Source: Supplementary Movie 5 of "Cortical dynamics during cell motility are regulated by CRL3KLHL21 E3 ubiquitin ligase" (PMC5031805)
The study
The authors test whether KLHL21, a substrate adaptor of the Cul3 E3 ubiquitin ligase, acts on microtubules at the cell cortex and on the microtubule plus-end binding protein EB1 in cultured human cells.

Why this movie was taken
To compare microtubule ends in cells of standardised shape. U2OS cells, depleted of endogenous EB1 by siRNA, express GFP-EB1 or GFP-EB1 K100R (lysine 100 changed to arginine, which cannot be ubiquitylated) and sit on fibronectin crossbow micropatterns. Four panels, one cell each: top left, control siRNA, GFP-EB1; top right, control siRNA, K100R; bottom left, KLHL21 siRNA, GFP-EB1; bottom right, KLHL21 siRNA, K100R. Contrast appears inverted (GFP dark); EB1 comets mark growing microtubule ends. Wide-field, deconvolved z-stacks of three planes, 0.435 µm apart. The printed clock runs 0 to 198 s over 100 frames, about 2 s per frame (Methods state 500 ms acquisition). Scale bar length not stated for the movie (5 µm in matching figures).

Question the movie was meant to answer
How do EB1-marked microtubule ends behave, particularly at the cell edge, and does this differ with KLHL21 depletion or the EB1 mutation?

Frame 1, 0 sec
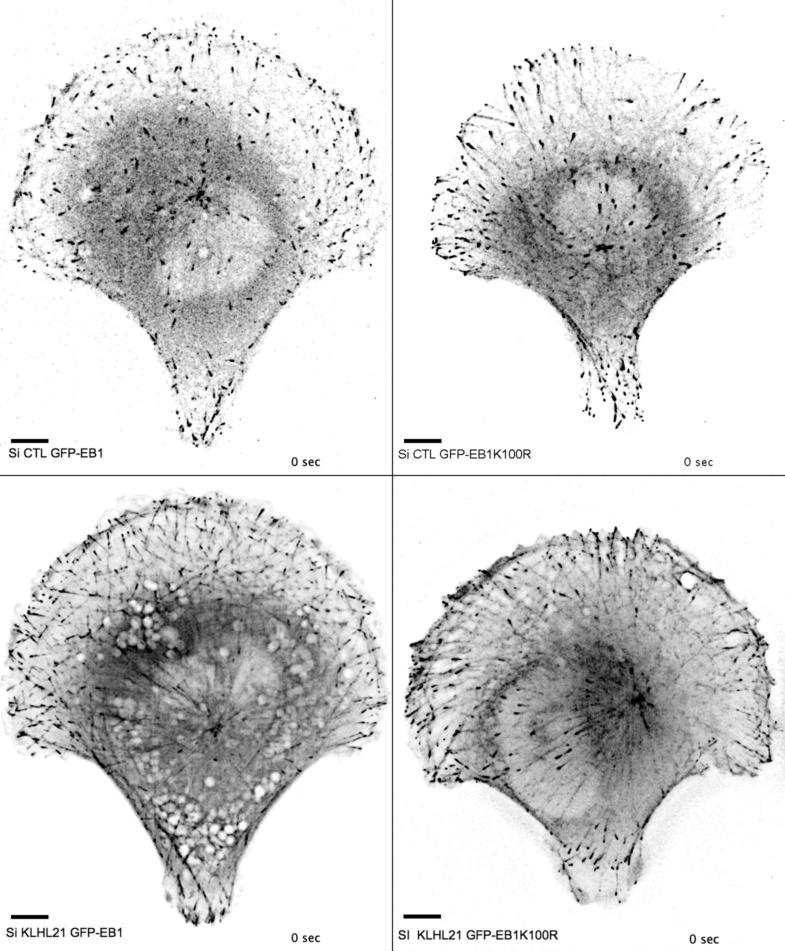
Each of these four interphase U2OS cells has spread on a crossbow, with a broad adhesive front along the arc and a narrow rear on the stem. Microtubules radiate from the centrosome, the focus of signal beside or over the nucleus, and extend plus ends toward the cortex. EB1 prefers the nucleotide-dependent cap of a growing end and leaves as the lattice matures behind it, so a comet reports growth and normally fades when growth stops. The experiment asks whether Cul3-KLHL21, perhaps through ubiquitylation of EB1 at K100, changes what ends do on reaching the cell edge.

All four arrays are already polarised and apparently growing. In the control GFP-EB1 cell, short separate comets fill the cytoplasm, and some near the front lie along the curved margin rather than pointing at it. In the control K100R cell, more ends point outward, with faint microtubule shafts behind them. Both KLHL21-depleted cells show stronger shaft labelling, and the K100R one has many ends crowded at the front. Shaft labelling may simply reflect more GFP-EB1, which spills onto the lattice at high levels. The wild-type depleted cell also contains many GFP-excluding vacuoles, of unknown cause. With one cell per condition and no time information yet, I can't say which ends grow, pause or persist.

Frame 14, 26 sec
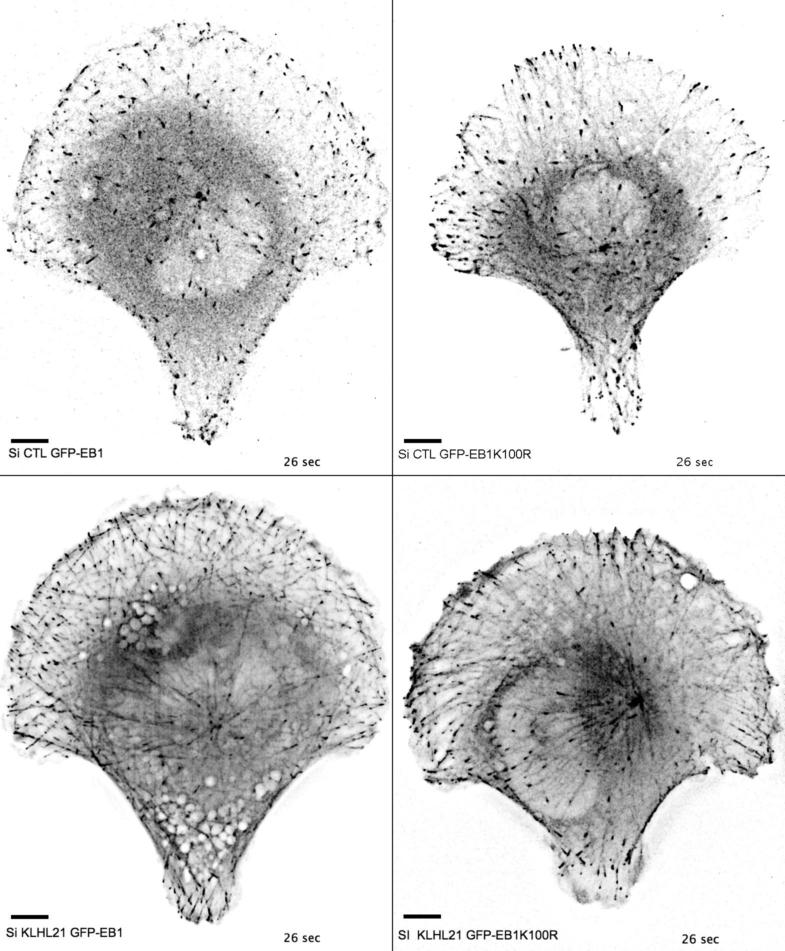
Microtubules are growing in all four cells while the cell outlines barely change, so the network turns over within a nearly fixed shape. The control GFP-EB1 cell shows this best: a small star of comets at the centrosome at 4 s disperses over the next few seconds, and new comets keep appearing around it and over the nucleus. The centrosomal region therefore seems to nucleate repeatedly, while most cytoplasmic comets have moved on or been replaced by 26 s.

At the front edge the two control cells differ. Ends in the control K100R cell grow out and many then stay at the margin with EB1 still on them: about half of the edge positions they occupy are still occupied 10 s later, against about a quarter in the control GFP-EB1 cell. Some of this could be a new end arriving on the same path. In the control GFP-EB1 cell, ends near the margin mostly run along it. The depleted K100R cell also keeps a dense rim, but shafts and soluble GFP-EB1 probably add to it. In its rear stem comets enter, but most stop short of the far margin.

Shafts still cross in the depleted GFP-EB1 cell. Its vacuoles fade along the sides of the nucleus but remain in front of it and toward the rear, probably through a change in focus or vacuole position.

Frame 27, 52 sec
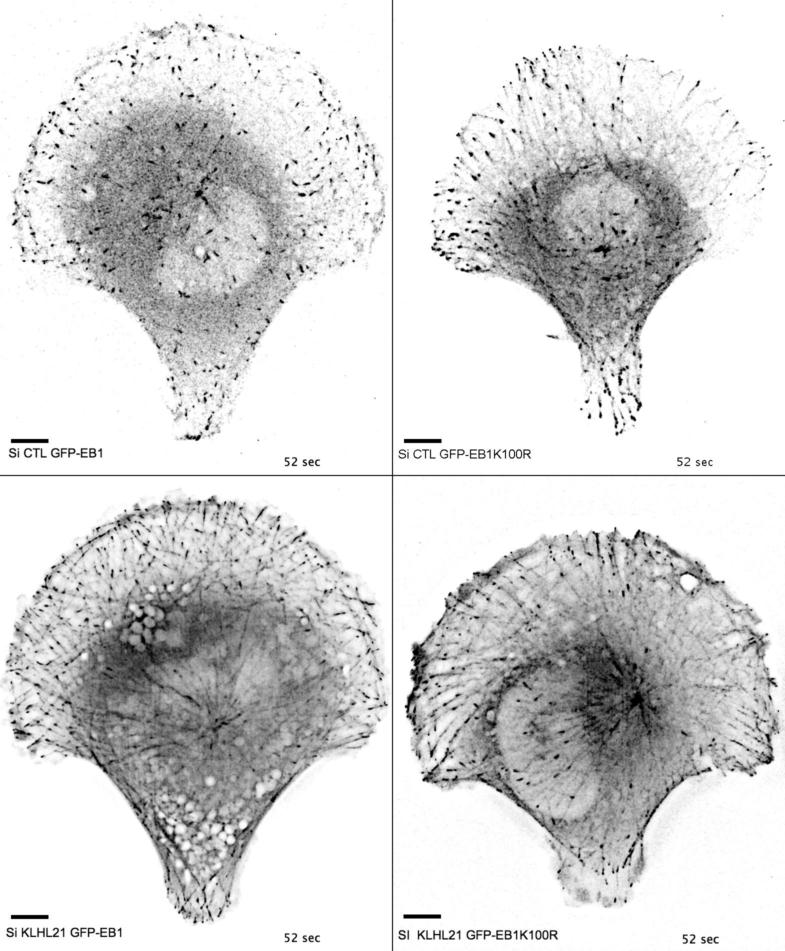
Microtubule growth looks close to steady state. In the control GFP-EB1 cell the comets change position from one sample to the next, yet they remain abundant, and the centrosome keeps sending out short rows of them, including over the nucleus. New growth therefore roughly replaces ends that stop growing or lose EB1. The line of signal along one flank of its front has thinned by 52 s, so that alignment with the margin was not permanent.

In the control K100R cell many ends still face outward along the front and many hold their places for 10 s or more. One sharply bent microtubule near the margin, there since the start, persists, and EB1 spots run along it to the bend at about 32 to 38 s, so successive ends probably share this track. It may have buckled against the cortex or been bent by actin flow.

The depleted K100R cell keeps its crowded edge, and signal thickens further on one flank, through more ends or thicker cytoplasm holding soluble GFP-EB1. Its rear stem keeps receiving comets at a steady number, but few come near the far margin. In the depleted GFP-EB1 cell, labelled shafts and vacuoles persist with little change.

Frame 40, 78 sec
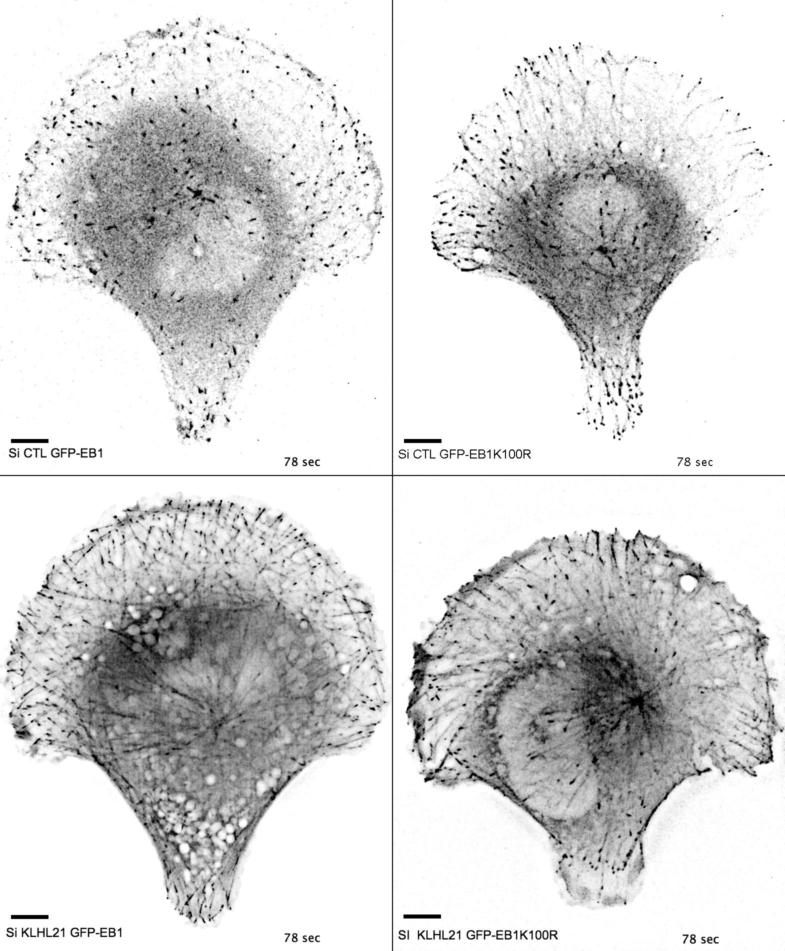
Microtubule growth continues at a near-steady level, and the cell margins now show how differently ends behave there. In the control GFP-EB1 cell, EB1 lined the tip of the rear stem at 52 s. That line breaks up over roughly ten seconds, and by 78 s separate comets occupy the stem, so ends there probably stopped growing and were replaced. Few comets leave its centrosome over the nucleus until about 66 s, although others leave on the far side; a row runs out beside the nucleus again by 78 s.

In the control K100R cell, single ends can be followed growing outward at about 0.2 µm/s and then stopping at the front margin without losing EB1. Most fade within a few seconds, but about a third of those arriving now stay 10 s or longer. Capture at the cortex, or very slow growth against it, could do this. A GFP-excluding vacuole rounds up at this cell's shoulder by about 66 s.

In the depleted K100R cell, comets still enter the stem but many lie short of its far margin. That cell's dense flank persists, but part of it is broad and diffuse beneath a ragged edge, so a thicker ruffle holding soluble GFP-EB1 could explain it. The depleted GFP-EB1 cell keeps its labelled shafts and vacuoles.

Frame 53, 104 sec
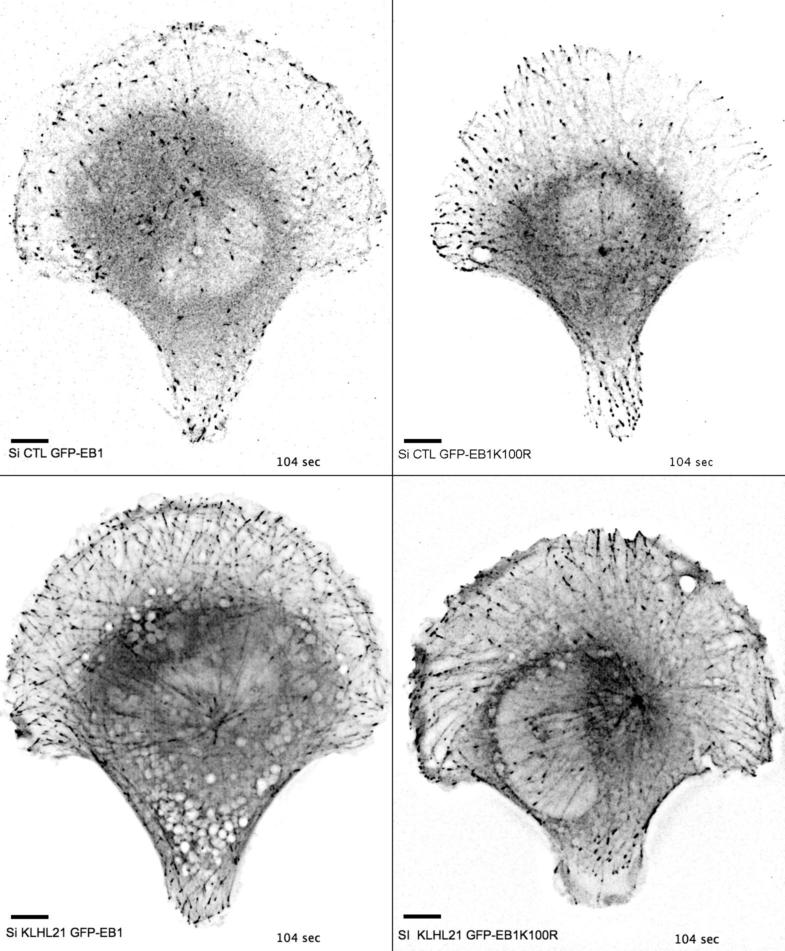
Microtubule growth and turnover continue at a near-steady level, and the control GFP-EB1 cell now shows what may be a second site of microtubule origin. Besides the centrosome, a smaller EB1 focus beside the nucleus stays in place throughout, and by 104 s several comets cluster around it. It could be non-centrosomal nucleation, as occurs at the Golgi in other cells, or a separated centriole; a crossing point of microtubule tracks is also possible. I can't assign every perinuclear comet to the centrosome.

In this cell's rear, EB1 gathers at the tip again by 92 s and stays there to 104 s, while other comets occupy the stem. Ends therefore accumulate repeatedly at this margin, probably by arriving faster than they lose EB1.

In the depleted K100R cell, comets still stop short of the rear margin, leaving a peripheral band nearly free of ends. Dense actin could exclude them, but actin is unlabelled. The other two cells show no clear change in organisation.

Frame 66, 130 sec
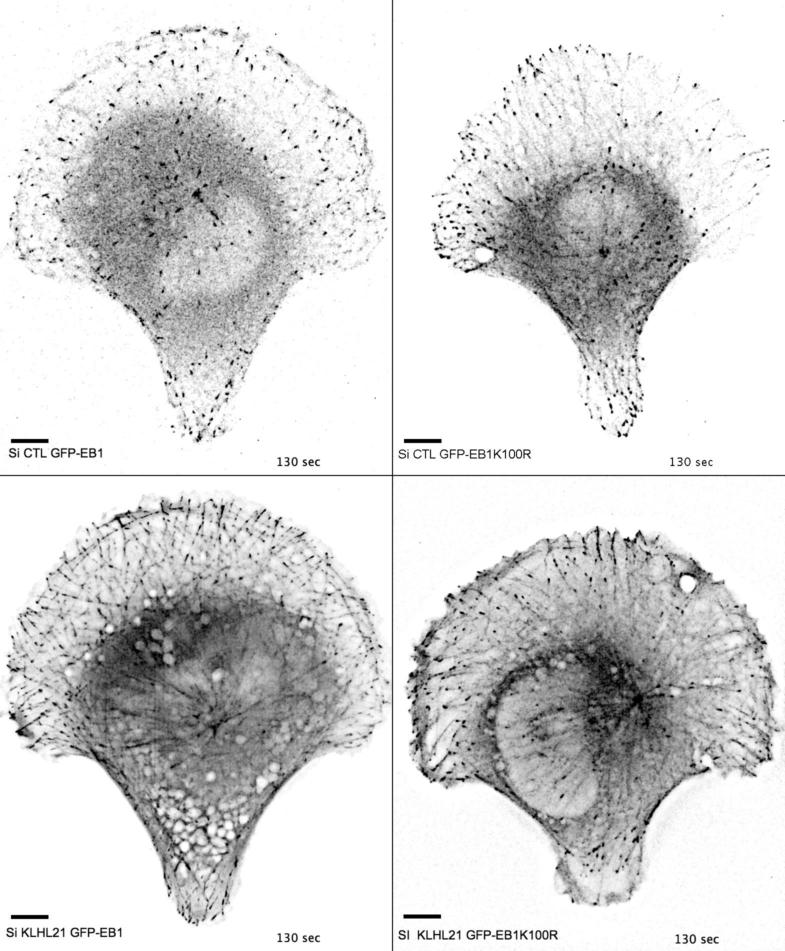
Microtubule growth continues near steady state, with the centrosome of the control GFP-EB1 cell as the clearest source. From about 122 s it sends a file of comets over the nucleus, and the file is still there at 130 s. Ends following one another like this suggest repeated nucleation along a shared path, perhaps guided by older microtubules. The comets around the second perinuclear focus have largely dispersed, leaving a weak spot, so that site is at most an intermittent source and may be only a crossing of tracks.

In the depleted K100R cell, the broad diffuse signal on the front flank and shoulder has thinned, leaving a spiky edge with EB1-labelled ends still behind it. A flattening ruffle would explain this, supporting soluble GFP-EB1 in thick cytoplasm over accumulation on microtubule ends. Ends still mostly stop short of this cell's rear margin.

The control K100R and depleted GFP-EB1 cells keep their organisation, although vacuoles shift in the latter.

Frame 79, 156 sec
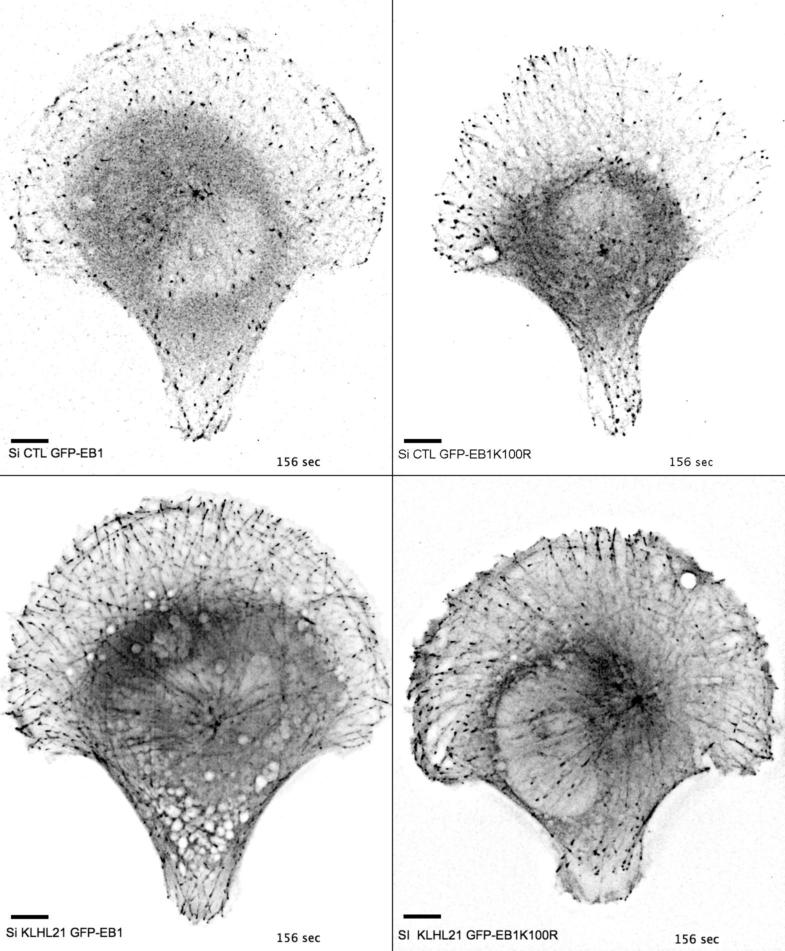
Microtubule growth remains near steady state, and the control GFP-EB1 cell shows that its centrosome does not stay committed to one path. The file of comets leading from it over the nucleus breaks up by about 144 s, leaving scattered comets there. The centrosome keeps its EB1 focus and has a small cluster of comets around it at 156 s, consistent with continued nucleation in changing directions. In the rear stem, comets line both concave sides and EB1 again collects at the tip, so growth is probably guided along these margins, perhaps by older microtubules.

In the depleted K100R cell, rows of ends fan from the centrosome across the nucleus, while the rear margin still has few ends.

Between about 148 and 156 s, the vacuoles in front of the nucleus in the depleted GFP-EB1 cell crowd into one fainter, lobed cluster. Separate outlines can still be made out within it, so this looks like rearrangement or a change in depth rather than fusion. The control K100R cell keeps its organisation, with many ends still held at its front margin.

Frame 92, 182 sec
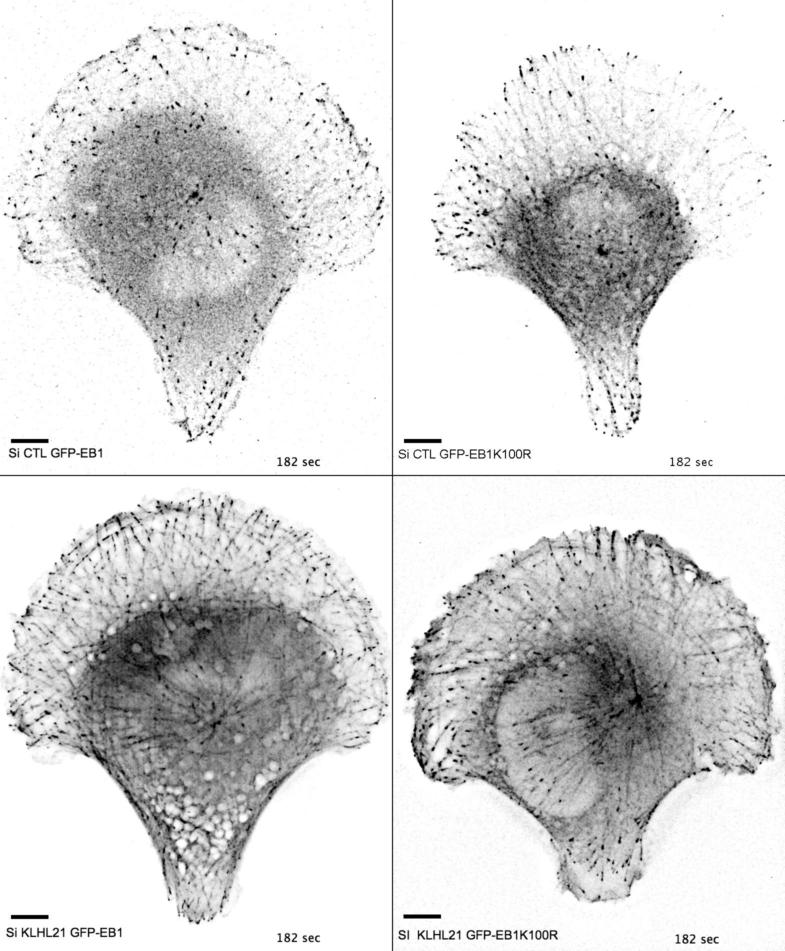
Microtubule growth remains near steady state, and the control GFP-EB1 cell shows one group of ends growing out together from its centrosome. A row leaves toward the nucleus at about 160 to 166 s. Its comets then spread apart as they cross the nucleus, forming a fan by 174 to 182 s at about 0.25 µm/s, while few new comets follow behind them. The fan is therefore largely the row seen later, not a second release, and departures toward the nucleus look uneven in time. In the rear stem, comets still run in file along the concave side.

Two GFP-excluding vacuoles change quickly near cell edges. The control K100R cell's vacuole at the shoulder disappears between about 162 and 166 s. The one beneath the front flank of the depleted K100R cell shrinks steadily from about 170 s, losing more than half its visible area by 182 s. Nearby comets stay sharp, so emptying or collapse fits better than a general focus change, though the vacuoles could still have moved in depth. Rapid vacuole loss therefore also occurs without KLHL21 depletion.

In the depleted GFP-EB1 cell, the vacuoles in front of the nucleus remain a lobed cluster. Ends in the depleted K100R cell still mostly stop short of the rear margin.

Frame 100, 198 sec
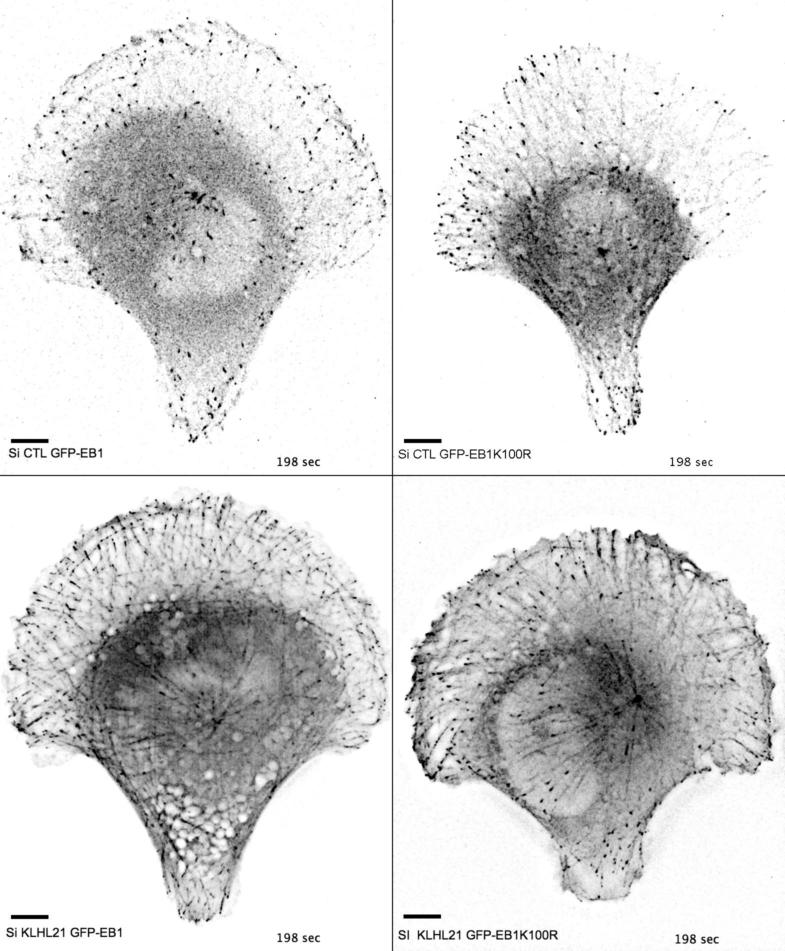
Microtubule growth stays near steady state to the end, and the control GFP-EB1 centrosome releases another group. Its earlier fan of comets crosses and thins over the nucleus by 190 to 192 s, while EB1 builds up at the centrosome. From about 194 s a compact group of new comets spreads from there onto the nucleus, about 30 s after the previous row left, supporting uneven nucleation or release. At one shoulder of this cell, ends that were already gathered draw into a tighter EB1 cluster from about 190 s, probably by converging there.

In the depleted GFP-EB1 cell, separate round vacuoles stand out in the lobed cluster, consistent with rearrangement or a change in depth. The vacuole at the depleted K100R cell's front narrows to a slit, consistent with collapse; ends still mostly stop short of its rear margin.

The edge difference between the control cells lasts to the end: about half of the EB1 spots at the control K100R front are matched by one in the same place 10 s later, against about a third in the control GFP-EB1 cell. Spots also persist at the edges of both depleted cells, but labelled shafts and ruffles inflate this. One cell each, with probably unequal GFP-EB1 levels, cannot attribute these differences to KLHL21 or K100.

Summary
Four interphase U2OS cells keep nearly fixed shapes while their microtubules turn over. Microtubules grow from a centrosome toward the cortex at about 0.2 µm/s (taking the scale bar as 5 µm), and EB1 binds the growing ends and leaves as the lattice matures. In the control GFP-EB1 cell, comets leave the centrosome in uneven groups: a star at 4 s, a file over the nucleus from about 122 s that breaks up by 144 s, a row at 160 to 166 s that spreads into a fan by 182 s, and a compact group from about 194 s. EB1 lines its rear tip at 52 s, disperses by 78 s, and gathers again by 92 to 104 s and at 156 s, so ends there are probably replaced. In the control K100R cell, ends grow outward and many then stay at the front margin with EB1 on them. The depleted GFP-EB1 cell keeps long labelled shafts, and the depleted K100R cell a crowded, ragged front. Network organisation changes little in 198 s. Vacuoles and ruffles change more.

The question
The movie answers partly, and the clearest contrast is between the two control cells. Within about 2 µm of the control GFP-EB1 front, most moving ends run along the margin and EB1 spots rarely stay put: about a quarter of positions are still occupied 10 s later, where about a tenth is expected by chance. In the control K100R cell more ends point outward and about half the positions are still occupied, though farther inside this cell the spots move on as in the other control. Of ends followed to the front, 17 of 130 in the control K100R cell keep EB1 there for 20 s or more, against 3 of 109 in the control GFP-EB1 cell. This fits pausing, capture or very slow growth at the cortex with EB1 retained. Both depleted cells also have persistent edge signal (about 60% after 10 s) and some ends held for 20 s or more (9 of 112 and 8 of 80), but labelled shafts and ruffles inflate this, since their interiors persist too. Growth in these two cells is harder to follow against the shafts. One cell per condition, with probably unequal GFP-EB1 levels, cannot attribute these differences to KLHL21 or K100.

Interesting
First, comets leave the control GFP-EB1 centrosome unevenly toward the nucleus: few do so at about 44 to 64 s and 144 to 150 s, while groups leave at about 124, 164 and 196 s. Nucleation or release may be irregular. I am fairly sure of the unevenness, but see no fixed rhythm, and focus could contribute. Counting departures in volumetric movies, with labelled γ-tubulin, would test it.

Second, ends in the depleted K100R cell mostly stop a few micrometres short of the rear margin throughout. Actin or a thin lamella could exclude them. I am fairly sure of the pattern, not the cause. Labelling actin and microtubules, then mildly inhibiting actin in many cells, would test this.

Third, GFP-excluding vacuoles near cell edges change quickly. One in the control K100R cell rounds up by about 66 s and vanishes between about 162 and 166 s; one in the depleted K100R cell is stable until about 168 s, then shrinks to a slit by 198 s. They may be macropinosomes, but I am unsure. Fluorescent dextran uptake with a membrane marker would distinguish internalised vesicles from focus changes.

